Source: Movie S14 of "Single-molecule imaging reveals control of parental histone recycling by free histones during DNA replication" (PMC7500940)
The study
The authors replicate single phage lambda DNA molecules carrying fluorescent nucleosomes in nucleus-free Xenopus laevis egg extracts inside a microfluidic chamber, and film by TIRF microscopy what happens to parental histones when replication forks reach them. There are no cells in the picture.

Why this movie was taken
It is one example molecule from a set illustrating fork-nucleosome encounters. The DNA is stretched horizontally and tethered to the glass at both ends; it is not itself stained. Yellow is recombinant Xenopus histone H4 labelled with Alexa Fluor 647 (H4-E63C), in sparse nucleosomes assembled beforehand. Red is Fen1-KikGR, a fluorescent protein that decorates replicated DNA (replication bubbles). Both colours appear to be merged in one panel. Extra unlabelled nucleosomes from the extract are invisible. Labelled histone signal can also fade by bleaching or exchange. Frames were normally taken 1 min apart. The available caption is cut off, so exact times and scale are unconfirmed; companion movies start 10 min into replication and have a 2 µm scale bar.

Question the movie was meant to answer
What happens to the yellow histone signals, in position and brightness, when the edge of a red replicated region reaches them?

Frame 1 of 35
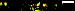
A single phage lambda DNA, held at both ends and unstained, carries sparse nucleosomes whose labelled histone H4 marks parental histones that were in place before replication. In these extracts, Mcm2-7 helicases are loaded onto DNA and then activated as CMG, which unwinds the duplex in pairs of diverging forks while polymerases copy both strands. Fen1, which trims Okazaki-fragment flaps, binds the new DNA, so Fen1-KikGR should reveal each bubble as a growing tract with a fork at each end. A nucleosome cannot stay intact as its DNA is unwound: its histones may be handed to a daughter strand behind the fork, pushed ahead along the DNA, or lost into the extract.

At this point the template looks largely unreplicated. H4 sits in separate foci, two close together toward one end and a crowded group near the middle, with long unlabelled stretches that may still hold extract-derived nucleosomes. Some of the central signals lie off the DNA axis, so they are probably H4 stuck to the glass or on neighbouring DNA. No extended Fen1 tract is visible; a faint fringe beside one focus next to the central group could be a young bubble, but is too weak to call. These foci give the starting positions and brightnesses against which any fork encounter can be judged.

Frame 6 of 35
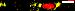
An origin has fired on this DNA, in the stretch between the focus next to the central group and a focus farther along, which was faint at first but then stayed in place. Fen1 first appears there as a compact spot in the frame before this one, then lengthens to about one scale bar. If frames are 1 min apart and the bar is 2 µm, that is faster than forks usually travel in egg extract (about 0.43 kb/min on average, PMC7615807). Fen1 loading may be catching up with DNA already copied, or nearby bubbles may have merged.

The tract's edges now abut an H4 focus on each side, and both remain. The inner focus held its place until this frame, then shifted about 0.7 µm away from the bubble and sits just ahead of its edge, which fits histones being pushed. However, its next neighbour shifted slightly the same way, so movement of the DNA itself could contribute.

The fringe I flagged earlier was more than tenfold weaker than the new spot's Fen1 and faded for two frames before it. The spot's margin lies close to it, so I cannot say whether they are related. Fen1 also flashed at the distant H4 pair in frame 4 and was gone a frame later, so no bubble formed there.

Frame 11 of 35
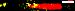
The two forks now have different outcomes with parental histones. The outward fork ran into its H4 focus, which stayed in place as Fen1 reached it, dimmed over about two frames and was gone by the third. Loss into the extract is the likeliest reading given the timing, though bleaching could contribute. That edge then barely advanced, so the fork may have paused or reached the tethered end.

At the inward fork, H4 kept retreating just ahead of the advancing Fen1 edge and met its neighbour, making a brighter, broader cluster. The distant H4 pair held roughly its position, so sliding of the whole DNA is less likely and pushing more so; local slack remains possible.

The cluster then resolved into two signals. In the newest frame Fen1 has passed one, which remains bright inside the tract, while the other sits farther along at its leading tip. The first may be histone transferred onto daughter DNA, but it must persist there to be convincing.

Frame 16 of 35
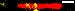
The inward fork has now left both H4 signals behind on replicated DNA, which fits parental histones being transferred to daughter strands. The leading signal was still at the Fen1 tip for about two frames and shifted slightly ahead of it. It then stopped, and the Fen1 edge ran past it to about 0.8 of a scale bar beyond. The fork probably pushed these histones until they were captured behind it, perhaps by histone-binding replisome parts or chaperones, which are invisible here.

The earlier-passed signal also persists, dipping and recovering, which strengthens the transfer reading. However, H4 just off the DNA axis beside it leaves a glass-stuck contribution possible.

The inward edge advances by about 0.4 µm per frame if the bar is 2 µm. That is roughly 1 kb/min or more on stretched lambda DNA, above the 0.43 kb/min average reported for such forks (PMC7615807), so neither signal halted it for long. The outward edge stays put. In the distant H4 pair, the outer member has nearly vanished and the inner one has dimmed in this frame, well ahead of the fork, so the fork did not evict them; this may be flicker, bleaching or exchange.

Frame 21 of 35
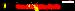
The inward fork keeps copying DNA until about frame 19, then appears to stall before reaching the distant parental histones. The Fen1 edge closes on the distant H4 by about 0.8 µm if the bar is 2 µm, and then gains nothing. Its apparent retreat is probably drift, since on-axis H4, distant H4 and the off-axis H4 all shift the same way. The gap still ahead is nearly a scale bar, so contact with labelled histones did not cause the stall. An unlabelled nucleosome, a slow replisome or fluctuating Fen1 binding could explain it.

Both H4 signals passed by the fork remain inside the tract, supporting transfer, although the one nearer the fork becomes fainter by the newest frame. It lies well behind the fork, so bleaching, exchange or flicker is likelier than eviction. The other now blends with off-axis H4 and is harder to judge.

Only the inner member of the distant pair brightens again, so its dimming was flicker. The outer member is missing throughout frames 17 to 21. It lay at the margin of the view and the fork never came near it, so bleaching, exchange or a slight shift out of view explains its loss better than eviction.

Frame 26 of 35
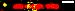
The parental histones passed by the inward fork stay on replicated DNA, which strengthens the transfer reading. The H4 signal nearer that fork, faint at frame 21, brightens again in the next frame and holds its place, so its dimming was flicker rather than loss. The second signal now separates from the off-axis H4 as its own focus on the DNA, though nearby glass-stuck H4 still makes its brightness unreliable. A weak H4 signal at the outward edge in frame 22 lasts one frame, so it is not a stable return of the histones lost there.

The inward fork is creeping rather than fully stopped. Its Fen1 edge gains about 0.4 µm if the bar is 2 µm, moving away from the H4 behind it and toward the distant H4 by similar amounts. Neither H4 signal shifts much, so drift explains little of this, though much of the gain is one step that regains the position held at frame 19. The outward edge meanwhile slips back about 0.3 µm, perhaps as Fen1 leaves or the DNA slackens. The remaining distant H4 is still ahead and uncontacted.

Behind the outward fork, Fen1 thins and then breaks in the newest frame. Copied DNA cannot become unreplicated, so Fen1 has probably left where Okazaki fragments are finished, or its binding is fluctuating.

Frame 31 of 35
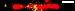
The inward fork barely advances, so no new encounter with parental histones occurs. Its Fen1 edge slips back, then ends about 0.1 µm beyond its starting point if the bar is 2 µm, while the outward edge also shifts and returns. The distant H4 is still about 1.1 µm ahead. It fades, recovers, almost disappears at frame 30 and is weak now; without contact, flicker or bleaching is likelier than eviction.

The Fen1 gap behind the outward fork is bridged within two frames and remains bridged, though thin at frame 30, which favours reversible Fen1 binding or a fluctuating signal over lasting departure from finished DNA. In a companion movie of another molecule, Fen1 also blanks across copied DNA for a single frame and returns. Fen1 also thins just fork-side of the transferred histones. A separate Fen1 signal beside the former gap is probably stuck to glass or on neighbouring DNA, though a daughter-DNA loop is possible.

Both passed H4 signals keep roughly their places through frame 30, supporting retention on copied DNA. The one nearer the fork is weak in the newest frame, too recently to call loss, and glass-stuck H4 still confuses the other.

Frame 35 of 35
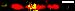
The parental histones passed by the inward fork remain on copied DNA to the end of the movie. The H4 signal nearer that fork, weak at frame 31, brightens again at about the same place, so that dimming was flicker. The other signal also persists, though glass-stuck H4 still contributes.

The inward fork creeps on by about 0.2 µm if the bar is 2 µm. Since frame 19 its Fen1 edge has moved about 0.5 µm relative to H4 both behind and ahead of it, roughly a tenth of its earlier speed, so it has slowed strongly rather than stopped; local compaction of the DNA could contribute. The distant H4 recovers, then ends faint and smeared, still uncontacted, so eviction by the fork is unlikely.

Fen1 now divides into three tracts: the thinning fork-side of the transferred histones became a gap at frame 32 that persists, and the break toward the outward fork reopens in the newest frame. Since this DNA was already copied, Fen1 is probably unbinding locally, perhaps as Okazaki fragments are finished.

This molecule therefore shows probable loss at one fork, and pushing followed by probable transfer at the other; it cannot show how common each is.

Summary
Times assume 1 min per frame and distances a 2 µm bar; neither is confirmed, though companion movies with the same frame count span 36 min. At a replication fork, CMG unwinds parental DNA and displaces its nucleosomes while polymerases copy both strands; Fen1 marks the copied DNA. Labelled H4 marks sparse parental histones at the start. Fen1 first appears as a lasting compact spot at frame 5 (about 4 min) and spreads to roughly 5 µm by frame 11 (10 min). Between frames 6 and 11, the outward fork reaches one H4 focus, which disappears, while H4 retreats ahead of the inward fork and meets its neighbour. From frames 11 to 16 (10–15 min), the inward fork leaves first one H4 signal and then the leading one behind on copied DNA. It advances at about 0.3–0.4 µm/min until about frame 19 (18 min), then slows roughly tenfold to a creep that gains about 0.5 µm by the end. Both passed signals remain, with fluctuations, to frame 35 (34 min). Fen1 coverage meanwhile breaks up, although replicated DNA should remain replicated.

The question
Partly. Parental histones meet different fates at the two forks. At the outward fork, H4 stays in place, dims and vanishes around contact (frames 6–9) without a lasting return, probably through eviction. At the inward fork, H4 moves ahead of the edge and joins a neighbour (frames 6–11); two signals then remain on copied DNA (frames 11–16) and persist to frame 35, suggesting sliding followed by transfer. Brightness is weaker evidence than position: H4 flickers, glass-stuck H4 contaminates the central group, and the outer member of the distant pair is lost from about frame 17 onward without fork contact, although it lay at the margin of the view. In a companion movie without replication, H4 signal also falls by about a quarter over 11 min. Bleaching or exchange could therefore mimic eviction, and only the timing favours the fork as its cause. One molecule cannot give frequencies.

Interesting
1. After two H4 foci meet ahead of the inward fork, one signal stays where they met while the other travels about 1.4 µm farther before it is left behind. The fork may pass one set of histones back while still pushing another. Low confidence: the foci cannot be told apart once merged, and glass-stuck H4 lies beside the first. A second nucleosome need not end sliding, since in a companion sliding movie pushed H4 appears to meet another focus and stays at the tip. Test: assemble differently coloured nucleosomes at defined spacings and compare sliding distance and transfer.

2. Fen1 opens gaps inside copied DNA: one in frame 26 closes and reopens nearby in frame 35, and another lies fork-side of the transferred H4 from frame 32 to the end. Local Okazaki-fragment maturation or changing Fen1 binding could explain them, and single-frame Fen1 blanking in a companion movie makes the brief gap the weaker case. Test: label nascent DNA independently, image PCNA with Fen1, and inhibit or deplete DNA ligase I.

3. The inward fork slows about tenfold while still more than 1.5 µm from the distant labelled H4, then creeps to about 1 µm from it; the outward edge stops earlier and slips back slightly. Unlabelled nucleosomes, torsion in doubly tethered DNA or a tether could impede them. The slowing is fairly certain, though Fen1 reports forks indirectly and DNA compaction could contribute to the creep; the cause is unknown. Test: track labelled CMG on singly and doubly tethered DNA, with and without histone-depleted extract or added topoisomerase.

